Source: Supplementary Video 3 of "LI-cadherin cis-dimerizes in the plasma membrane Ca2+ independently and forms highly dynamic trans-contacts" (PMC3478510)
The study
The authors tag LI-cadherin, a non-classical cadherin with a short cytoplasmic region, with fluorescent proteins at its intracellular C terminus. They express it in cultured cells and study its distribution, lateral interaction and mobility with and without extracellular calcium.

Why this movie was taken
It belongs to the photobleaching (FRAP) experiments. Transiently transfected HEK293 cells express LI-cadherin-YFP (yellow), imaged by confocal microscopy at 37 °C, 36–48 h after transfection. The file order and text point to the experiment in calcium-containing buffer (2 mM), in a contact between two transfected cells; the file has no descriptive caption, so this is not certain. Typically, 10 scans precede laser bleaching of a defined part of the contact, followed by post-bleach scans. Single panel; no clock or scale bar is visible in the frames supplied. The related figure is 12.9 µm wide, but whether this movie matches it is unsure. Repeated scanning can itself bleach YFP.

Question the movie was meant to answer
Does fluorescence in the bleached part of the contact change over time, and if so, how and how fast?

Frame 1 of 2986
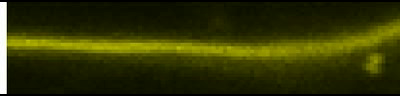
LI-cadherin-YFP lines the contact between what are probably two transfected HEK293 cells, forming a continuous band whose width reflects optical blur, since the two apposed membranes lie too close together to resolve. From other work, LI-cadherin carries seven extracellular cadherin repeats that bind calcium and adhere to LI-cadherin on the opposite cell. Its cytoplasmic tail is very short and, unlike that of classical cadherins, does not bind catenins, so it has no such link to actin. Whatever holds it in the contact should therefore come largely from trans binding across the gap and cis interactions within each membrane.

Bleaching will test how firmly it is held. Bleached YFP stays dark, so any signal returning to the bleached stretch must come from unbleached molecules arriving, by diffusion along the membrane or by vesicle delivery; trapped molecules would leave a lasting dark gap.

The contact now appears unbleached: the band is unbroken, with only modest unevenness, and the weaker signal where it curves may reflect membrane tilt or focus as much as fewer molecules. Both cytoplasms are dim, so most of the local cadherin is at the contact. One bright spot just inside one cell is probably a vesicle carrying LI-cadherin, though a single frame cannot show whether it is endocytic or secretory.

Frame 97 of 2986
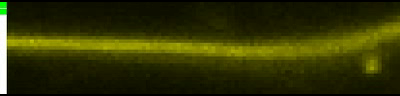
LI-cadherin-YFP is at steady state along the contact: the band keeps its position, curve and continuity, with no bleached gap yet, so these look like pre-bleach scans. The bright patches along it shift from scan to scan and none persists or grows, so they are more likely detection noise than stable cadherin clusters. Any overall dimming is slight and would fit YFP lost to repeated scanning rather than cadherin leaving the membrane. A steady band does not mean immobile molecules, because fluorescent cadherins swapping places would look the same.

The probable vesicle is the only structure that clearly moves. It jitters by roughly its own width and ends slightly farther from the contact, without a sustained run or visible fusion. It is probably confined by tethering or crowded cortical cytoplasm. Its change from two-lobed to compact could reflect rotation, two neighbouring vesicles, or movement during the scan, so its trafficking direction remains open.

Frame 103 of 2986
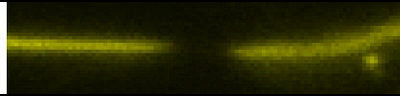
The laser has bleached LI-cadherin-YFP in the middle of the contact in one abrupt step. The darkest core covers about an eighth of the visible band, with dimmed shoulders that bring the half-depth width to about a fifth. The cadherin itself is probably still there, adhering but dark: the flanking stretches keep their course and the two cells do not visibly separate. Signal in the core falls to about 6% of its earlier level, so molecules in both apposed membranes were hit if both cells express the fusion. The haze on both sides of the gap dims too, erasing a faint diffuse patch in the opposite cell, as expected if the beam also bleached nearby cytoplasmic or out-of-focus YFP.

No clear refilling is visible yet. Farther along, the flanks keep their brightness, so mixing is not fast enough to drain the whole contact during the bleach. The graded shoulders could reflect the beam's profile or some diffusion during bleaching, so they do not yet show mobility.

The probable vesicle, outside the bleached zone, stays fluorescent and has shifted slightly back toward the contact, consistent with confined jitter rather than directed transport.

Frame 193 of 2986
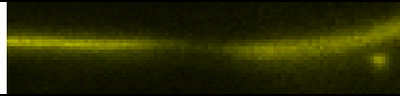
LI-cadherin-YFP is now moving within the contact: the bleached stretch is refilling from both ends, so at least part of the population is mobile. The sharp flank tips soften, signal spreads inward, and a faint bridge spans the gap by the end, though its middle remains far dimmer than the flanks. Meanwhile the flanks fade next to the gap, as expected if fluorescent molecules diffuse in while bleached ones diffuse out.

This edge-first pattern, with no bright spots arriving in the gap, favours lateral diffusion over vesicle delivery. YFP recovering from a reversible dark state should brighten the whole gap together, so it is at most a minor contributor. Trans-bound cadherins probably exchange more slowly than unbound ones, but recovery is too incomplete to separate mobile from trapped fractions.

The probable vesicle drifts less than its own width along the contact, away from the gap, then wavers; it plays no visible part in the refilling.

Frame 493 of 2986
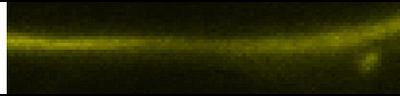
LI-cadherin-YFP keeps mixing along the contact, and the bleached stretch has become a continuous but still distinct dip. A faint bridge spans it first; then its middle gradually brightens while the neighbouring flanks dim, so the contrast shrinks from both sides. By the end the middle stands at a little over half the level of the more distant flanks and about three-quarters of the flanks right beside it, so the dip has widened as it filled. That spreading strengthens the case for lateral diffusion: fluorescent molecules move in and bleached ones probably move out. A substantial share of the cadherin is therefore mobile even while the contact holds its course, perhaps because adhesive bonds break and re-form or because many molecules are unbound. The remaining dip could mean unfinished mixing or a trapped fraction. The flanks also dim farther from the gap, suggesting some scan bleaching, so recovery is best judged against them rather than the original brightness.

The probable vesicle stays compact, then becomes faint and elongated, then two-lobed, and partly compacts again. This fits a tubular endosome, two adjoining vesicles, or rotation and focus change; no fusion with the contact is visible.

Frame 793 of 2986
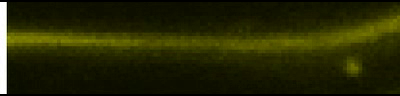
LI-cadherin-YFP continues to even out along the contact, but more slowly: the middle of the former gap climbs from a little over half to about three-quarters of the flank level. It remains dimmer than both flanks, by less on the curved side than on the straight one. Slowing is expected as the concentration gradient flattens, so it does not by itself reveal a trapped fraction. The flank maxima also soften, consistent with continued exchange plus some scan bleaching. The straight flank looked brighter before bleaching, so the remaining asymmetry is not all missing recovery.

The contact shifts sideways by less than its own width without breaking, so the adhesion is probably accommodating slight cell movement while its cadherins exchange.

The probable vesicle compacts, stretches into a faint two-lobed form roughly perpendicular to the contact, then compacts again, ending farther from the contact. Repeating this cycle favours a flexible tubular endosome or two linked vesicles over a chance overlap, though rotation or focus change remains possible. It neither reaches the contact nor feeds the recovery.

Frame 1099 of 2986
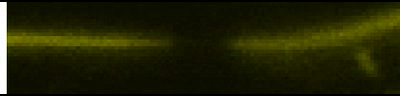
LI-cadherin-YFP has been bleached a second time, abruptly, in what looks like the same middle stretch of the contact. Until then the cadherin was still levelling out slowly: the old dip was barely distinguishable from the curved flank, and only the straight flank stayed somewhat brighter. The signal then falls to near background, while the flanks keep their course and brightness and the probable vesicle carries on from its previous position and shape, so this is a new bleach rather than cell separation or a replay.

Most molecules darkened now must be ones that had moved in since the first bleach. Any trapped fraction there should already have been dark, so the second recovery should report mainly the mobile pool. If it returns close to the level just before this bleach, mobility has persisted; a clear shortfall beyond flank dimming would suggest slower exchange, new trapping or depleted fluorescent cadherin nearby.

The probable vesicle stretches into a faint rod and tilts, strengthening the tubular endosome reading, without touching the contact.

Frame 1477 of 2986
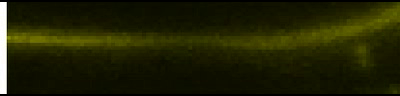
LI-cadherin-YFP refills the contact a second time, again from the edges inward: a faint bridge spans the gap early, then its middle brightens gradually while the flanks dim slightly, leaving a broad dip whose middle is at about half the level of the distant flanks. Both the pattern and the pace resemble the first recovery, which took a similar number of frames to reach this stage. The cadherin therefore remains mobile, and the first bleach did not noticeably crosslink or immobilise it. No bright carriers appear in the gap, so lateral diffusion within the still-continuous contact remains the best explanation. The middle is still dimmer than both flanks, especially the straight one, so it is too early to say whether recovery will reach the level before this bleach.

The probable vesicle swings from roughly perpendicular to the contact to oblique, resolves into two lobes, then swings back. The lobes stay paired through this turn, which favours a short tubular endosome or two tethered vesicles pivoting locally; it does not visibly fuse with the contact. A second, faint spot shows at the field edge in the same cell, farther from the contact, so this region probably holds more than one LI-cadherin carrier.

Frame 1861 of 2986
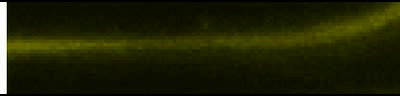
LI-cadherin-YFP is levelling out along the contact for a second time, but it has not finished. The dip narrows in contrast and grades into the curved flank, while its middle reaches only about 70% of the flank level, compared with about 80% just before the second bleach. Much of the refilled pool is therefore still mobile, with no obvious new trapping; the lower level can come from mixing that is still under way and from a local pool already thinned by two bleaches. It cannot exclude a fraction darkened by the first bleach and still held there, and scan bleaching makes absolute recovery uncertain.

The contact also tilts slightly, its straight end shifting by about its own width or less without breaking, so the cells probably moved a little while adhesion held.

The probable vesicle tilts, compacts, then dims and travels along the contact away from the bleached stretch until it passes out of the field, about halfway through this interval. After long confined pivoting this looks like release from a local tether, possibly with transport along the cytoskeleton. It never touches the contact, so it does not end by fusing there within view. A very faint spot appears intermittently on the opposite side of the contact. It might be a carrier in the other cell, but it is too weak and brief to explain the broad recovery.

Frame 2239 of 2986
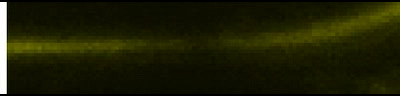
LI-cadherin-YFP has been bleached a third time in the same middle stretch, and it is again refilling from the edges. Just before this bleach the second recovery had slowed almost to a halt with the middle still about a quarter below the distant flanks, although close to the flank beside it on the straight side. Relative to the contrast before the second bleach, that recovery was nearly complete; relative to the unbleached contact, a shortfall had built up. Unfinished mixing and loss of fluorescent molecules nearby could produce it, and cadherin darkened by the first bleach and still trapped there would add to it unseen.

After the abrupt loss, the flank tips soften, faint signal creeps inward, and a weak bridge now spans the gap while its centre stays darkest. This repeats the early stage of the previous recoveries and again points to lateral diffusion, with no bright carrier entering the gap. The unbleached flanks stay continuous, so the cells probably remain adherent as their cadherins exchange.

A faint spot brightens at the field edge, away from the contact and beside its curved end. A spot had already shown there while the endosome-like structure was still in view, so it is probably another carrier rather than the lost one returning.

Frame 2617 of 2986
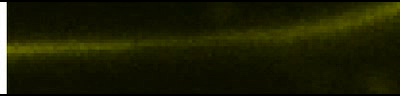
LI-cadherin-YFP is refilling the contact for a third time: the weak bridge brightens through its middle until it reaches a little over half the level of the distant flanks, while the flanks soften and dim slightly. The edge-first pattern and roughly similar pace to the earlier recoveries suggest that the same mobile pool keeps exchanging by lateral diffusion, without obvious progressive immobilisation. Total signal along the visible contact now barely falls as the gap fills, so the dimming of the flanks mostly reflects cadherin redistributing into the gap. The band is dimmer overall than early in the experiment, probably because repeated bleaching and scanning have depleted fluorescent molecules, so the remaining dip cannot be read as trapped cadherin.

The contact's middle and curved end shift slightly toward the opposite cell, flattening its bend without breaking. The two cells are probably still moving a little, with adhesion intact.

A diffuse patch appears in the opposite cell, near the curved end of the bleached stretch, and stays through the later part. A similar faint patch lay nearby before the first bleach erased it, so this may be an out-of-focus carrier or compartment regaining fluorescent cadherin. Refilling was under way before it was clear, and no fusion is visible, so it is unlikely to drive the recovery. The spot at the field edge stays put and fluctuates in brightness.

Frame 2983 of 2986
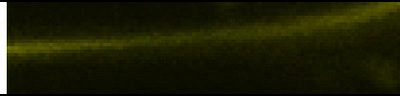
LI-cadherin-YFP is still evening out along the contact for a third time, slowly as the gradient runs down, and the movie stops before it is level. The dip grades into the curved flank and its middle sits about a third below the distant flanks, lower than before the third bleach. Over the third recovery, the signal gained in the gap nearly matches the signal lost from the flanks, which is what redistribution of one membrane pool should give. Three similar edge-first recoveries indicate that this mobile pool diffuses laterally and persistently while the contact stays continuous. They do not show complete mobility: trapped cadherin could still be dark from the first bleach, and unfinished mixing hides any small shortfall.

The contact's middle and curved end move further the same way, by less than half its width, so the cells are probably still shifting slightly. Adhesion and exchange thus coexist, plausibly through short-lived or unbound cadherins and no catenin anchor. In E-cadherin, removing the cytoplasmic tail also speeds recovery at cell contacts (PMC4728362), though the movie does not test this for LI-cadherin.

The spot near the field edge broadens and drifts modestly toward the contact without reaching it; the diffuse patch in the opposite cell fades to the field edge. Neither visibly feeds the recovery.

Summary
LI-cadherin-YFP lines what is probably a contact between two transfected HEK293 cells. Known work suggests its extracellular repeats hold it there, because its short tail lacks a catenin link to actin. The contact was at steady state for ten scans until a laser bleach between frames 96 and 101 darkened its middle to about 6%. The cadherin then refilled the gap from both edges: a faint bridge by 193, a little over half the flank level by 493 and about three-quarters by 793. The same stretch was bleached again between 1096 and 1101, reached about half the flank level by 1477 and about 70% by 1861. After a third bleach between 2096 and 2101, its middle was still about a third below the flanks at the end. Flanks dimmed during refilling and no bright carriers entered the gap, so fluorescent cadherin probably diffused in as bleached cadherin left. The visible contact stayed continuous outside the bleached stretch and shifted slightly, so adhesion probably held. Overall brightness fell, probably from bleaching and scanning.

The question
Yes, fluorescence returns, from the edges inward, after each of three bleaches. Frames 103, 193, 493 and 793 show the first recovery; 1099, 1477 and 1861 the second; 2239, 2617 and 2983 the third. One scan spans ten movie frames and the bleaches are 100 scans apart. The gap-to-flank contrast regains about half to 60% of its value before each bleach in 40 scans, then slows; after about 85 scans it has regained about 70% the first time and 80–90% later. Spreading from the edges by simple diffusion describes all three fairly well with 0–20% of the cadherin trapped, and more than about 30% fits worse, although the brightness scale and the length of contact outside view are unknown. Without a clock or scale, no rate in seconds or diffusion coefficient follows. The movie therefore answers clearly that much of the cadherin is mobile, but only partly how fast and how completely. It cannot show calcium dependence. The study's other bleaching movie also refills, and faster per scan, but its buffer and scan interval are not labelled.

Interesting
First, the three recoveries share one pattern but not one end point: the middle ends lower relative to the flanks each time (about 80%, 73%, 64%), yet regains a larger share of its own starting contrast. Trapped cadherin should stay dark after the first bleach, so later recoveries mainly sample mobile molecules; unfinished mixing and a thinned local pool could lower the end point. Confidence is moderate. Normalising each recovery to an unbleached contact, or photoactivating a small patch and following what stays, would separate these.

Second, before bleaching the curved part looks about a third dimmer than the straight end at its peak, but it is also broader, and summed across its width the deficit is only about a fifth. Local membrane tilt or focus therefore explains part of it; real enrichment could explain the rest. Confidence is low to moderate. A z-stack with a membrane dye would separate geometry from enrichment.

Third, a probable cadherin carrier stretches, pivots and compacts near the contact for most of the movie's first half (193, 1099), then runs along the contact and leaves the field between 1631 and 1681, without visible fusion. It could be a tubular endosome released from a tether. A separate faint spot at the field edge was already there before it left. Confidence is low to moderate. Endosomal markers, surface labelling of LI-cadherin and microtubule depolymerisation could test its identity, origin and tethering.

